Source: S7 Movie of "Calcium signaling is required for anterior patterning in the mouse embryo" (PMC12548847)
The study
The authors film calcium activity in live, freshly dissected mouse embryos at stages from E0.5 to E5.5, and test what calcium signalling does in the embryo at E5.5.

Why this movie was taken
It is one stage of the descriptive series, in an untreated embryo. The frames are labelled E3.5 and the text cites this movie for E3.5, although the file caption says E3.0. The embryo is from a cross of GCaMP6f and mT/mG mice. GCaMP6f is a calcium sensor, brighter when cytosolic calcium rises, shown in a purple-to-yellow colour scale; membrane-tdTomato (white) outlines the cells. Left panel: both signals; right panel: GCaMP6f alone. The paper names two tissues at this stage, the trophectoderm and the inner cell mass (ICM); neither is labelled in the frames. Zeiss LSM 880 confocal, apparently a single optical section, one frame every 5 s, clock 0 to 595 s (about 10 min). Scale bar 25 µm.

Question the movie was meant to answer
What is the level of calcium signal in the different cells of the embryo at this stage, and does it change over 10 min?

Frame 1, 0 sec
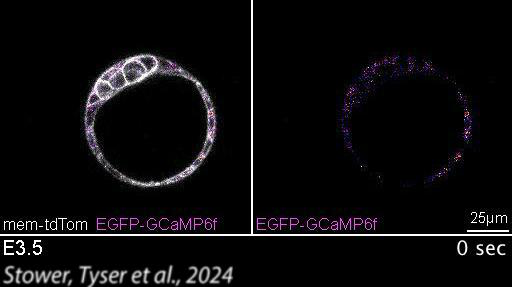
This is a mouse blastocyst, the stage just before implantation, with its first two lineages already separate. The trophectoderm, a thin epithelium that will contribute to the placenta, forms the wall: its mural cells are stretched around the fluid-filled blastocoel, and its polar cells cover the inner cell mass (ICM), the source of the embryo proper and yolk sac endoderm. Membrane-tdTomato outlines a few rounded, tightly packed ICM cells at one pole. The large cavity and flattened wall show a well-expanded blastocyst; in such embryos, the trophectoderm pumps sodium inward, water follows, and tight junctions hold the fluid in.

Cells generally keep cytosolic calcium near 100 nM by pumping it out or into the endoplasmic reticulum, so opening channels can produce a brief rise. GCaMP6f will test whether either tissue makes such rises over 10 minutes.

At this moment the embryo looks calcium-quiet: no cell is filled with bright signal. GCaMP6f is weak and speckled, with the brightest specks in a few mural cells on the flank away from the ICM, while the ICM carries only sparse, weak specks. One frame cannot separate higher calcium from more sensor or thicker cytoplasm in the section, and isolated specks may be detector noise. Change over time will be the test.

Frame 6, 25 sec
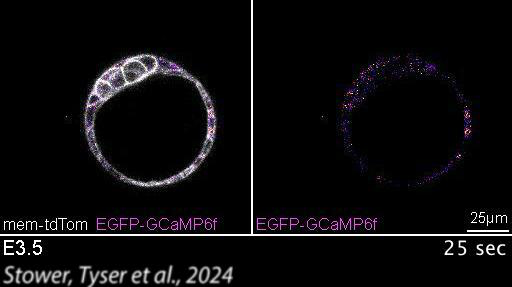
Both tissues hold cytosolic calcium near a steady baseline over these 25 seconds: no trophectoderm or ICM cell stays bright and then fades, and no rise passes from one cell to the next. Calcium transients in non-excitable cells commonly last several seconds to tens of seconds, so sampling every 5 s should catch most of them, though a very brief or local release could be missed.

The individual GCaMP6f specks reshuffle at each time point, as expected when few photons come from a dim sensor, so they should not be read as calcium sparks. The short mural stretch on the flank away from the ICM nevertheless stays brighter throughout, with a one-frame swing upward at 20 s. Membrane-tdTomato shows a cross-wall at each end of the stretch, so it is a single mural cell, about 17 µm long, and its brightness stops at its own borders. The adjoining wall is almost as thick, about 4 to 5 µm against about 5 µm here, so thickness alone probably does not explain the difference. More sensor in this cell or a higher resting calcium level are both possible, and GCaMP6f intensity alone cannot separate them.

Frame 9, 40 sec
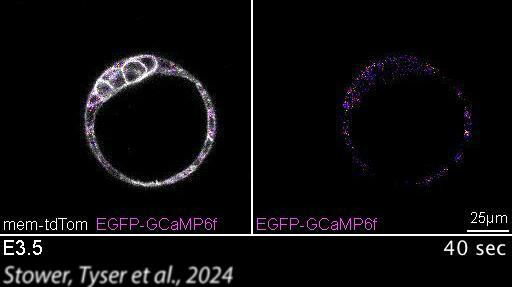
Neither the trophectoderm nor the ICM produces a calcium transient in these 15 seconds. No cell fills with GCaMP6f signal, and no rise spreads between neighbours, so release and entry of calcium still appear balanced by the pumps that clear it. The bright mural cell on the flank looks slightly weaker at 40 s, but the change is no larger than its flicker between time points, so it does not show falling calcium.

A second region also stays relatively bright: the trophectoderm at one edge of the ICM, where the polar cells give way to the mural wall. The cells there are less flattened than most of the mural wall, so more cytoplasm, and therefore more sensor, probably lies in the section. Thickness can explain this second region better than it explains the bright mural cell, whose wall is only slightly thicker than its neighbours'. The cavity and wall keep their shape, with no sign of contraction or collapse.

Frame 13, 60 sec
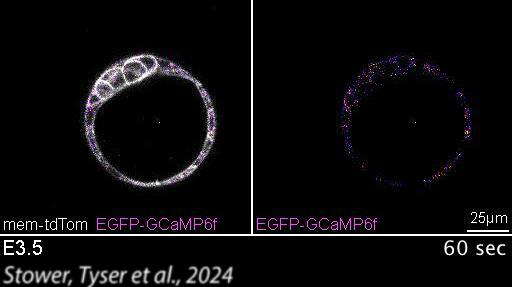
Calcium in both tissues stays at its resting level through the first minute: no trophectoderm or ICM cell fills with GCaMP6f signal, and no rise travels along the wall. The bright mural cell, slightly weaker at 40 s, is stronger at 50 s and weaker again at 55 to 60 s. Swings in both directions within 20 s fit flicker around a steady level rather than a fall in calcium.

The ICM is dim but not empty, since weak GCaMP6f signal recurs across it at successive time points. ICM cells therefore probably carry the sensor, and a large calcium rise there should be detectable, although some of this faint signal could be blur from the polar trophectoderm next to them. The lone speck in the blastocoel at 60 s lies in cell-free fluid and is probably noise or debris, not calcium release.

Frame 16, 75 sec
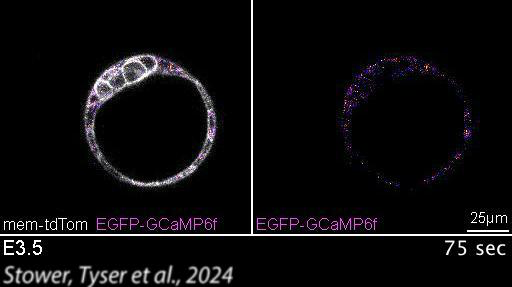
Calcium stays at rest in both tissues over these 15 seconds, with no trophectoderm or ICM cell brightening as a whole. The trophectoderm at one edge of the ICM flickers brighter at 65 s, and the opposite edge has a small bright patch at 75 s. Neither fills a cell, and no rise crosses the tissue between them, so this is not a travelling calcium wave.

Both edges carry GCaMP6f signal throughout, and membrane-tdTomato shows the wall thickening there as it meets the ICM. At the thinnest part of the mural wall, opposite the ICM, the sensor is sparse and leaves a gap at 75 s although the membrane outline is unbroken. This pattern strengthens the idea that cytoplasmic thickness sets much of the resting brightness, though uneven sensor expression remains possible. The bright mural stretch on the flank persists, and the speck in the blastocoel is gone by 65 s, as expected for noise or drifting debris.

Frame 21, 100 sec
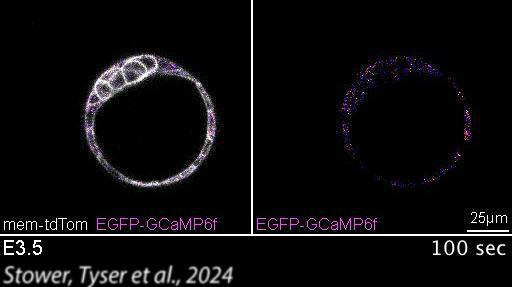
Cytosolic calcium remains at its resting level in both tissues through 100 s: no trophectoderm or ICM cell brightens as a whole, and no rise passes between neighbours. The bright mural stretch on the flank weakens around 90 to 95 s and is strong again at 100 s, repeating its earlier flicker rather than starting a calcium rise.

The thinnest mural wall, opposite the ICM, still gives sparse GCaMP6f signal, but the gap seen there at 75 s fills by 80 s and gaps reappear at slightly different places. That gap was therefore probably too few photons from thin cytoplasm, not a cell lacking sensor.

The quiet so far argues against frequent, cell-wide calcium spikes in this section, but not against rare ones. In fertilized mouse eggs, for example, calcium spikes are typically many minutes apart, so a slow rhythm could still be missed.

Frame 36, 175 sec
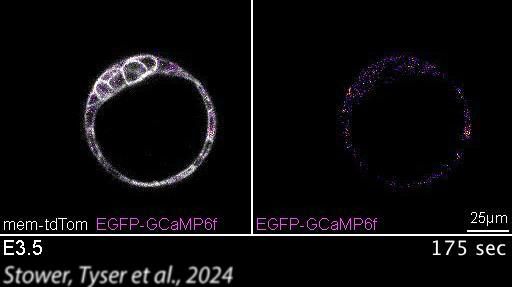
Cytosolic calcium stays at rest in both tissues for another 75 seconds: no trophectoderm or ICM cell fills with GCaMP6f signal, and no rise spreads to a neighbour. The trophectoderm at one edge of the ICM has a few brighter specks at 175 s, but the edge as a whole is no brighter then, and similar clusters came and went there earlier, so they fit flicker. The bright mural cell on the flank persists after almost three minutes. A single transient lasting seconds to tens of seconds cannot explain it, leaving more sensor, a steady calcium difference or, less likely, thicker cytoplasm.

Membrane-tdTomato shows the ICM cells keeping their neighbours and nearly the same outlines, moving by no more than about 0.1 µm. Small differences between single time points therefore give no sign that the cells are rearranging. The mural wall also keeps its shape, so the blastocyst holds still while its calcium stays quiet.

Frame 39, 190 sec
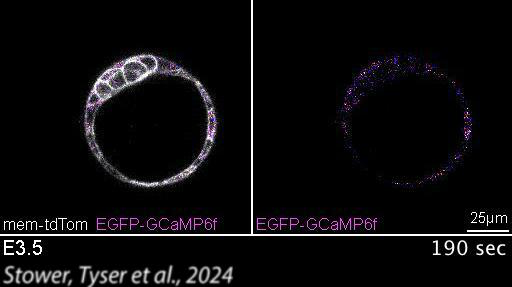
Calcium handling stays at rest in both tissues over these 15 seconds: no trophectoderm or ICM cell brightens throughout, and no rise passes between neighbours. The bright mural cell on the flank dims at 180 s and recovers by 185 to 190 s, matching its earlier flicker. The mural wall between that cell and the pole opposite the ICM carries a few more bright GCaMP6f specks at 185 and 190 s, but they are scattered and shift between time points, so they do not show calcium spreading from the bright cell.

Membrane-tdTomato shows the ICM cells keeping the same neighbours and outlines. The cavity stays fully expanded, so the wall continues to hold its fluid without any visible calcium transient.

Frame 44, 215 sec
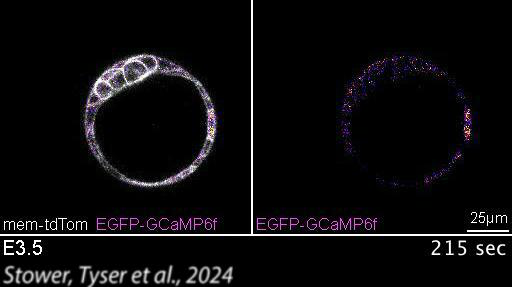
One mural trophectoderm cell, the persistently bright one on the flank, now appears to start a calcium rise. Its GCaMP6f signal is within its usual range through 210 s and jumps to about 1.75 times its usual level at 215 s, filling the cell from end to end, including the dimmer middle. That is well beyond its earlier flicker, but one time point is not enough to be sure. The next ones should show whether it holds, fades like a transient or drops straight back.

The signal stops sharply at the cell's two borders and the adjoining wall stays close to its own level, so the rise is so far confined to this cell. Membrane-tdTomato shows no matching change in the wall's shape or position, making thickening or a focus shift unlikely. If calcium is rising, release from the endoplasmic reticulum or entry across the plasma membrane could supply it; the movie cannot tell which. The ICM and the rest of the trophectoderm remain at their resting level.

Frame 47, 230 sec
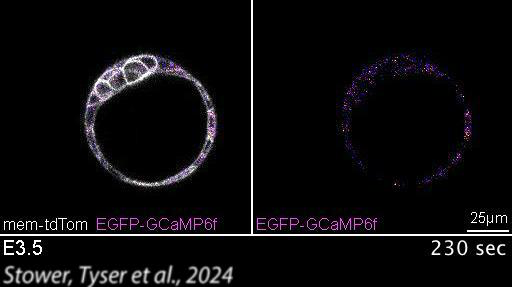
The bright mural cell on the flank has probably made a small, brief calcium transient and cleared it. Its GCaMP6f signal holds at about 1.8 times its usual level at 220 s, falls to about 1.3 at 225 s and is back by 230 s, a rise and fade over about 15 s. No earlier swing of this cell was as large or lasted more than one time point. GCaMP6f releases calcium in well under a second or so, so a fade over 10 s would reflect the cell's own clearance, probably by pumps returning calcium to the endoplasmic reticulum or out of the cell.

The mural wall directly next to it, on the side away from the ICM, brightens just afterward. Its signal is about 1.4 times its usual level at 220 s, doubles at 225 s, when a normally dim part also lights up, and is falling by 230 s. The delay of about 5 s suggests that the rise passed to this neighbour, perhaps through a diffusing messenger, but one coincidence cannot prove it. The wall on the ICM side does not follow, the ICM stays at rest, and membrane-tdTomato shows no shift of the wall that would mimic a rise.

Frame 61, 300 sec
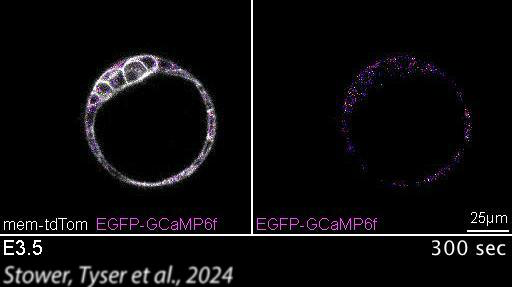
Cytosolic calcium returns to rest and stays near it through the 5-minute mark, with no cell-wide flash and no rise passing between neighbours. The mural cell on the flank does not repeat its transient: after one-frame swings to about 1.2 times its usual level at 235 and 250 s, its GCaMP6f signal settles slightly below that level by 285 to 300 s. The neighbouring wall that brightened at 225 s also stays near its usual level. These later swings are much smaller than the near-doubling at 215 to 220 s, so they do not weaken its reading as a transient.

The edges of the ICM fluctuate without a sustained change. Membrane-tdTomato shows the largest ICM cell displaced by about 0.3 µm from its position at the start of the movie, while the other cells moved by about 0.1 µm; the cell may be flexing or the focus drifting slightly, and no calcium rise accompanies it. The cavity stays expanded.

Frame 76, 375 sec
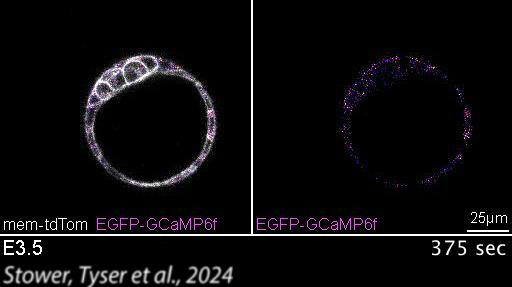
A second part of the mural trophectoderm, the wall near the pole opposite the ICM, becomes modestly brighter in this interval. Its GCaMP6f signal is mostly about 1.3 to 1.5 times its usual level from 310 to 355 s, dips briefly around 330 s, and is back near that level by 365 to 375 s. Membrane-tdTomato stays steady there, so a focus shift is unlikely, and a small, slow calcium rise is possible. The change is close to the flicker at any single time point, so only its persistence supports it, and I hold it less firmly than the transient at 215 to 220 s.

The bright mural cell on the flank stays near its usual level throughout. It is stronger at its end away from the ICM at 360 s only, which fits flicker, and it shows no rise that could have set off the change farther along the wall. The ICM and its edges only fluctuate, with no cell-wide flash. ICM cells keep their neighbours and the cavity stays expanded.

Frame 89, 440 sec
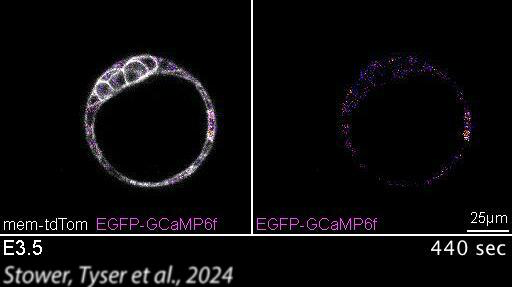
Most of the embryo stays at resting calcium, but the bright mural cell on the flank may be making another small rise. Its GCaMP6f signal varies around its usual level from 375 to 420 s, is thin at 430 s, then reaches about 1.4 times that level at 440 s, most strongly at its end away from the ICM. That is smaller than at 215 to 220 s and only one time point shows it, so the next ones must show whether it holds, fades or vanishes.

The stretch often splits into two bright patches with a dimmer gap between them. Membrane-tdTomato shows no cross-wall at the gap, only at the two ends, and a dark oval lies there, so the gap is most likely the nucleus of one cell, from which this sensor is largely excluded. The two patches are then the cytoplasm on either side, and a stronger patch at one end need not be a local calcium release.

The adjoining wall does not brighten in step, and the ICM and its edges only fluctuate, so no rise is spreading.

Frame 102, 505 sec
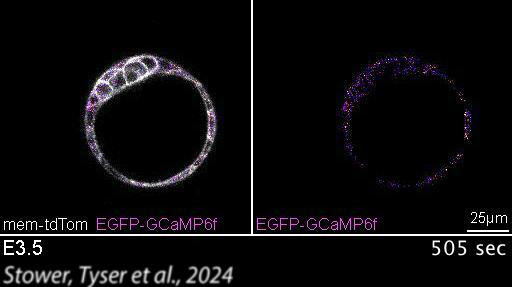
The bright mural cell on the flank probably makes a second small calcium transient. The single high point at 440 s does not hold, and the cell is near its usual GCaMP6f level by 455 s. Its signal then climbs to about 1.55 times that level at 465 and 470 s and declines through 475 to 485 s. Another one-frame peak of the same height follows at 490 s, too brief to be sure of. The rise at 465 to 470 s resembles the one at 215 to 220 s, about 250 s earlier, but is smaller, and cytoplasm on both sides of the nucleus brightens. Membrane-tdTomato shows no shift of the wall at that moment.

This time the adjoining wall on the side away from the ICM does not follow, so the rise stays within one cell. A transient here therefore does not always have a matching rise next door.

A small patch of trophectoderm at one edge of the ICM is brighter at 505 s, but the signal there has varied before and does not spread. The ICM stays dim, its cells keep the same neighbours, and the cavity stays expanded.

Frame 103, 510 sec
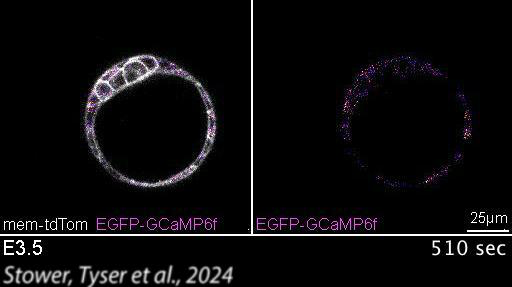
Both tissues stay near resting calcium over this single 5 s step: no trophectoderm or ICM cell brightens throughout, and no rise crosses to a neighbour. The mural cell on the flank that was active at 465 to 490 s is back slightly below its usual GCaMP6f level. It again shows two patches of cytoplasm on either side of its nucleus, the one farther from the ICM being stronger.

The compact bright patch in the trophectoderm at one edge of the ICM has become a looser scatter of specks by 510 s, although the edge as a whole is not dimmer; without a cell filling evenly, this still fits flicker. A small patch also brightens in the mural wall near the pole opposite the ICM, but only slightly, and the wall between it and the bright cell stays dim, so nothing has visibly travelled. The ICM remains dim and the cavity expanded.

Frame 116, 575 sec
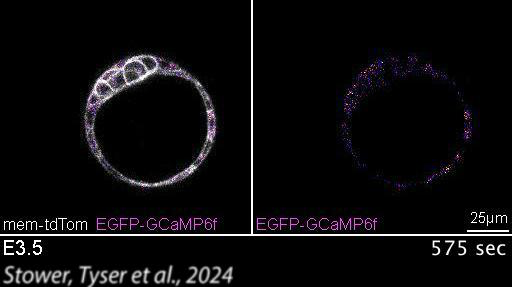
Cytosolic calcium stays near rest in both tissues over these 65 seconds: no trophectoderm or ICM cell flashes throughout, and no rise passes between neighbours. The mural cell on the flank fills more evenly with GCaMP6f signal at 540 s, then is sparser and split by its nucleus again by 565 to 575 s. That peak is only about 1.2 times its usual level, well short of its rises at 215 to 220 s and 465 to 470 s, so it is flicker rather than a third transient.

The mural wall near the pole opposite the ICM, which was modestly brighter at 310 to 355 s, is above its usual level at 545 to 550 s and again at 575 s, but near it in between. Small calcium releases there are possible, but no rise holds, and nothing joins it to the bright cell.

ICM cells still carry weak, uneven signal, keep their neighbours and show no calcium burst, while the cavity stays expanded. The blastocyst is therefore holding its structure at resting calcium.

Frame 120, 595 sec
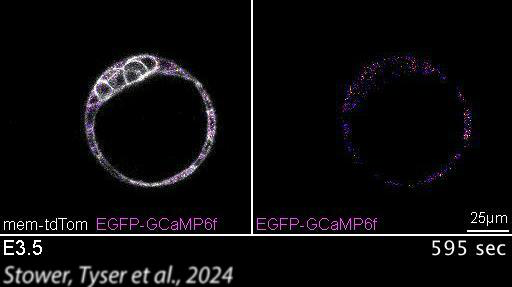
Both tissues end the 10 minutes near resting calcium: no trophectoderm or ICM cell flashes throughout in these last 20 seconds, and no rise passes between neighbours. The bright mural cell on the flank varies within about 15% of its usual GCaMP6f level, which is its flicker, not a transient. The mural wall near the pole opposite the ICM keeps modest signal at every time point, without a peak that holds.

Over the whole movie, GCaMP6f signal is low, uneven in the trophectoderm and weak in the ICM, with few changes. The clearest are two small rises in one mural cell, at 215 to 220 s and 465 to 470 s, the first followed within about 5 s by the wall next to it. The ICM shows none. Sporadic, small calcium transients in single mural cells are therefore probably part of this blastocyst's normal state, while it keeps its cavity expanded and its ICM together without large or embryo-wide ones. Rare, small or out-of-section events could still be missed, and absolute calcium levels cannot be compared between tissues.

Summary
This expanded mouse blastocyst keeps cytosolic calcium near a resting baseline for most of 10 minutes while holding its structure. Its trophectoderm forms a sealed wall around the fluid-filled cavity and covers a small, packed ICM at one pole. Cells generally keep cytosolic calcium low by pumping it out or into the endoplasmic reticulum, so a burst of release or entry should brighten GCaMP6f.

Signal is weak in the ICM and uneven in the trophectoderm. One mural cell on the flank stays brighter throughout and probably makes two small transients: its signal reaches about 1.8 times its usual level at 215 to 220 s and fades by 230 s, then about 1.55 times at 465 to 470 s. The adjoining wall away from the ICM doubles at 225 s, just after the first rise, but does not follow the second. The wall near the pole opposite the ICM is modestly brighter from 310 to 355 s. The ICM shows no transient, and no wave crosses the embryo. ICM cells keep their neighbours and the cavity stays expanded, so neither tissue visibly needs large calcium bursts to hold this structure over 10 minutes.

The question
GCaMP6f signal is low in both tissues and changes little over 10 minutes. The trophectoderm carries patchy signal, strongest in one mural cell; the ICM is dim but not empty. The frames at 0, 75 and 595 s show this baseline. The frames at 215 to 230 s show the clearest change, a brief rise in the bright mural cell and then in the wall beside it; those at 465 to 470 s show a smaller one.

The movie answers the question partly. It gives good evidence against large, frequent or embryo-wide transients in this section, and fair evidence for sporadic, small ones in mural trophectoderm, in a noisy signal from one embryo. It cannot give absolute calcium or compare resting levels between tissues, because cytoplasmic thickness and sensor amount also affect brightness. Rare, very brief, small or out-of-section events could be missed.

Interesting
First, one mural cell is both the brightest at rest and the most active. Its signal ends at its own cell borders and splits around its nucleus, so it differs as a whole cell, by more sensor or higher resting calcium. I am sure of the persistence, fairly sure of the 215 s transient, and less sure that it passed to the neighbour, since this happened once. A ratiometric calcium sensor and faster stacks would test the first two; blocking gap junctions would test the spread.

Second, membrane-tdTomato outlines ICM cells more strongly than much of the mural wall, even where the ICM faces the cavity. Steeply oriented or folded membrane could explain this, as could more membrane marker. I am fairly sure of the contrast, but unsure of its cause. Full stacks with a second membrane dye would test it.

Third, the largest ICM cell shifts by about 0.3 µm, mostly in the first half, while the other cells move about 0.1 µm, without a calcium rise or neighbour exchange. It may be flexing, or focus may be drifting; I have low confidence in active movement. Fast three-dimensional imaging, with and without myosin inhibition, would distinguish them.

